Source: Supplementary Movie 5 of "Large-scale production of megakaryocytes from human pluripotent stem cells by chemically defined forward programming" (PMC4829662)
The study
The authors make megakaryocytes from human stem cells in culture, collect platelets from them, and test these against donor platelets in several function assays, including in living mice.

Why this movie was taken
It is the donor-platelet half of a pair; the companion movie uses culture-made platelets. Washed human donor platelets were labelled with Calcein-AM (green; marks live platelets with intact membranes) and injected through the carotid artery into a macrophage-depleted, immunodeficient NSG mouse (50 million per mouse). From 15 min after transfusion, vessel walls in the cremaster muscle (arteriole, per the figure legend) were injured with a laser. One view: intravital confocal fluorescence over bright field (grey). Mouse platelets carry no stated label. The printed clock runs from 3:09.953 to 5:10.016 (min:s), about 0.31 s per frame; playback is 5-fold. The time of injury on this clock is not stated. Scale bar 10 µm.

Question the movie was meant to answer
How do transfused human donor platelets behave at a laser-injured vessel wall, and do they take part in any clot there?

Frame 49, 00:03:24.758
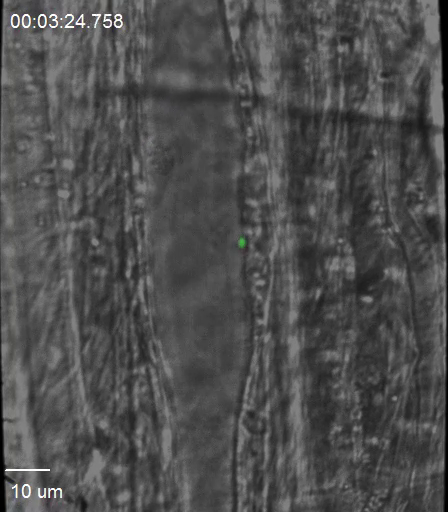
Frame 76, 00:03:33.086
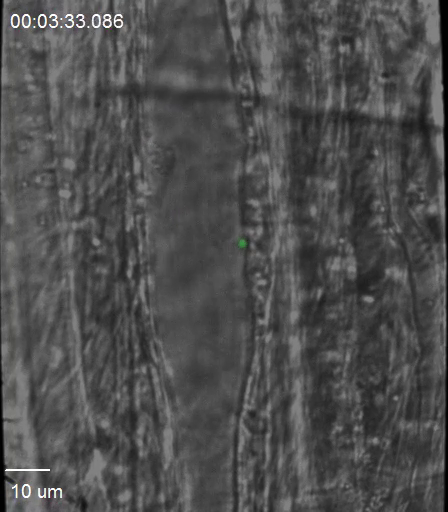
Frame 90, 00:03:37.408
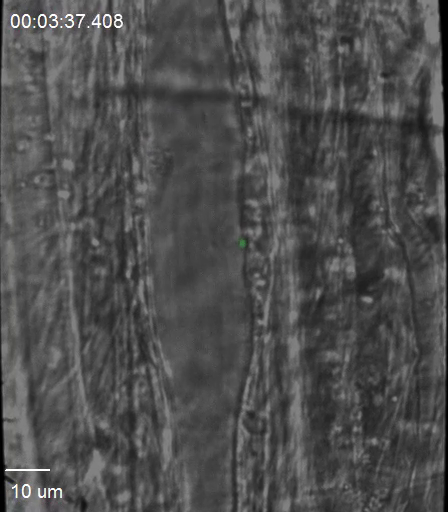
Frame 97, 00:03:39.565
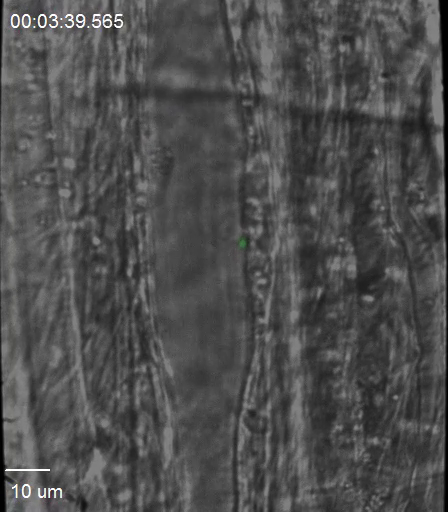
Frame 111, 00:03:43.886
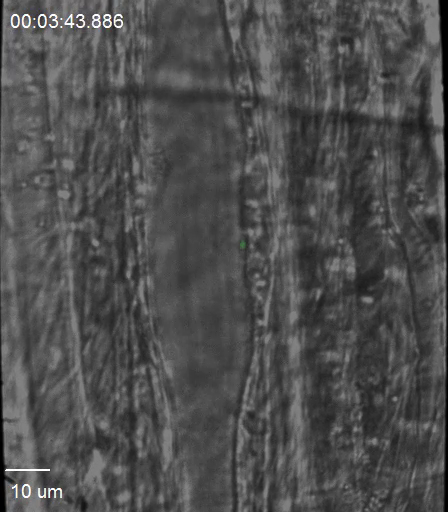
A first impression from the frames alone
A rare donor platelet is the first cell seen at the site, about 20 s before visible unlabelled build-up. Frames show: one Calcein-positive cell arrests at about 3:23.2 (frame 44). Unlabelled material first becomes suggestive at about 3:43 and is a clear strip by 3:53.8. Established knowledge: 50 million donor platelets are probably only a few percent of a mouse's circulating platelets, so many mouse cells would be expected to arrive for each donor cell. Inference: single mouse platelets may have been invisible in bright field, or washed, labelled donor cells may have been primed and bound preferentially, perhaps seeding the deposit. If priming is the cause, it also affects any comparison of donor with culture-made platelets. This is one site, so chance is possible.

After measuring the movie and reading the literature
First glowing platelet may not be first arrival
One glowing human platelet stopped on an injured mouse vessel wall about 20 seconds before unlabelled clot material became clear, but because only human cells were labelled the movie cannot show whether unseen mouse platelets were already there.

The deciding test cannot be run: no mouse platelet label exists in this movie, and there is one usable site (1 of 1; the companion movie could not be scored). The test I used as a substitute, whether a lone platelet can be seen in bright field, was inconclusive.

What is seen is as the reader described. No green is present at the wall through frame 43; a bright Calcein-positive cell is there at frame 44 (3:23.2), shifts a few pixels and fades. Other donor cells arrest later and fade at similar rates, so it is best read as an ordinary donor platelet. Unlabelled material then builds up on the same wall. Downstream of the cell it exceeds moving-tissue controls from about frames 101-120, roughly 20 s after arrest. Upstream, one measure rises within 2-4 s, but a stricter scan finds only 0 of 8 and then 3 of 8 spots above controls. Wall movement or swelling may explain that, and null regions also triggered in a third analysis.

Whether mouse platelets were present before 3:23 is untested. Averaged over the cell, two donor platelets left almost no bright-field signal once green was removed. Looking at texture, however, all five cells tested stood out from nulls. The overlay itself can produce that, and the one cell that lost nearly all its glow had been joined by deposit. So I cannot say that a lone mouse platelet would have been missed, nor that it would have been seen. The scan before frame 44 is near control level, which counts mildly against my reading.

I still favour visibility bias: with only donor cells labelled, they are recognised singly and at once, while host cells are recognised as a mass. Chance is next. Priming or seeding is untested; the handling literature points both ways, with preactivation signs but lower ADP responses. Injury time is unknown, as the clock has no pause, and S6 lost 2.4 s at its injury.

The paper reports donor-cell density at maximal thrombus size and shows this vessel (Fig. 6h,i). Supplementary Fig. 5e shows human platelets in mouse blood in vitro. Arrival order was not found. The nearest paper opened, PMC3176312, already states that transferred labelled platelets leave host platelets unseen. What remains is one example of a known limitation: of low interest, and useful mainly as a caution.

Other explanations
1. Chance, the donor cell really was first (about 13%). For: scan before frame 44 is at control level. Against: donor fraction is probably a few percent (established-knowledge estimate, not measured here); n=1.
2. Donor cells primed by washing/labelling and bound first, perhaps seeding (about 6%). For: donor arrest precedes clear deposit at this 1 site; transferred platelets can be activated by handling (PMC3176312); washing gives preactivation signs (PMC4725951). Against: the same paper finds lower ADP responsiveness; later unlabelled change is not confined to the donor cell, with early change, if any, upstream. Mechanism untested.
3. Laser flash or autofluorescence (about 1%). Against: 96-frame track, slow shift, fading like later cells.
Human VWF binding poorly to mouse GPIb (PMC3736878) is the opposite species pairing, so it does not decide.

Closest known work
Nearest: PMC3176312 (opened at passages): labelled transferred platelets leave endogenous platelets unlabelled, preventing measurement of total recruitment, and handling may activate them. Same limitation, in mouse platelet imaging of inflammation rather than human cells at laser injury. What is left as new is only one worked example of it. Source PMC4829662 (opened): same movie, no arrival order in passages read. PMC5442763 (opened at passages): labelled human iPSC platelets in thrombi of NOG mice, no first-arrival analysis in passages read. PMC6976668 (opened at passages): human platelets circulating in macrophage-depleted NSG mice. PMC4725951 (opened at passages): washing, preactivation signs and reduced ADP response in vitro. PMC3736878 (opened at passages): VWF-GPIb species barrier, opposite pairing.

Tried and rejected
Claim that single platelets leave no bright-field trace: withdrawn after 5 of 5 cells exceeded nulls in texture. Using the last dim phase of cell 1 as a glow-free test: neighbouring deposit changes equally. Template-fitted onset: nulls also crossed. Unregistered differences: drift dominates a wall control. Ring test around 2 cells: not separable from overlay/compression. S6 for arrival order: frames missing at injury. First frame as injury time: unsupported, no clock pause.

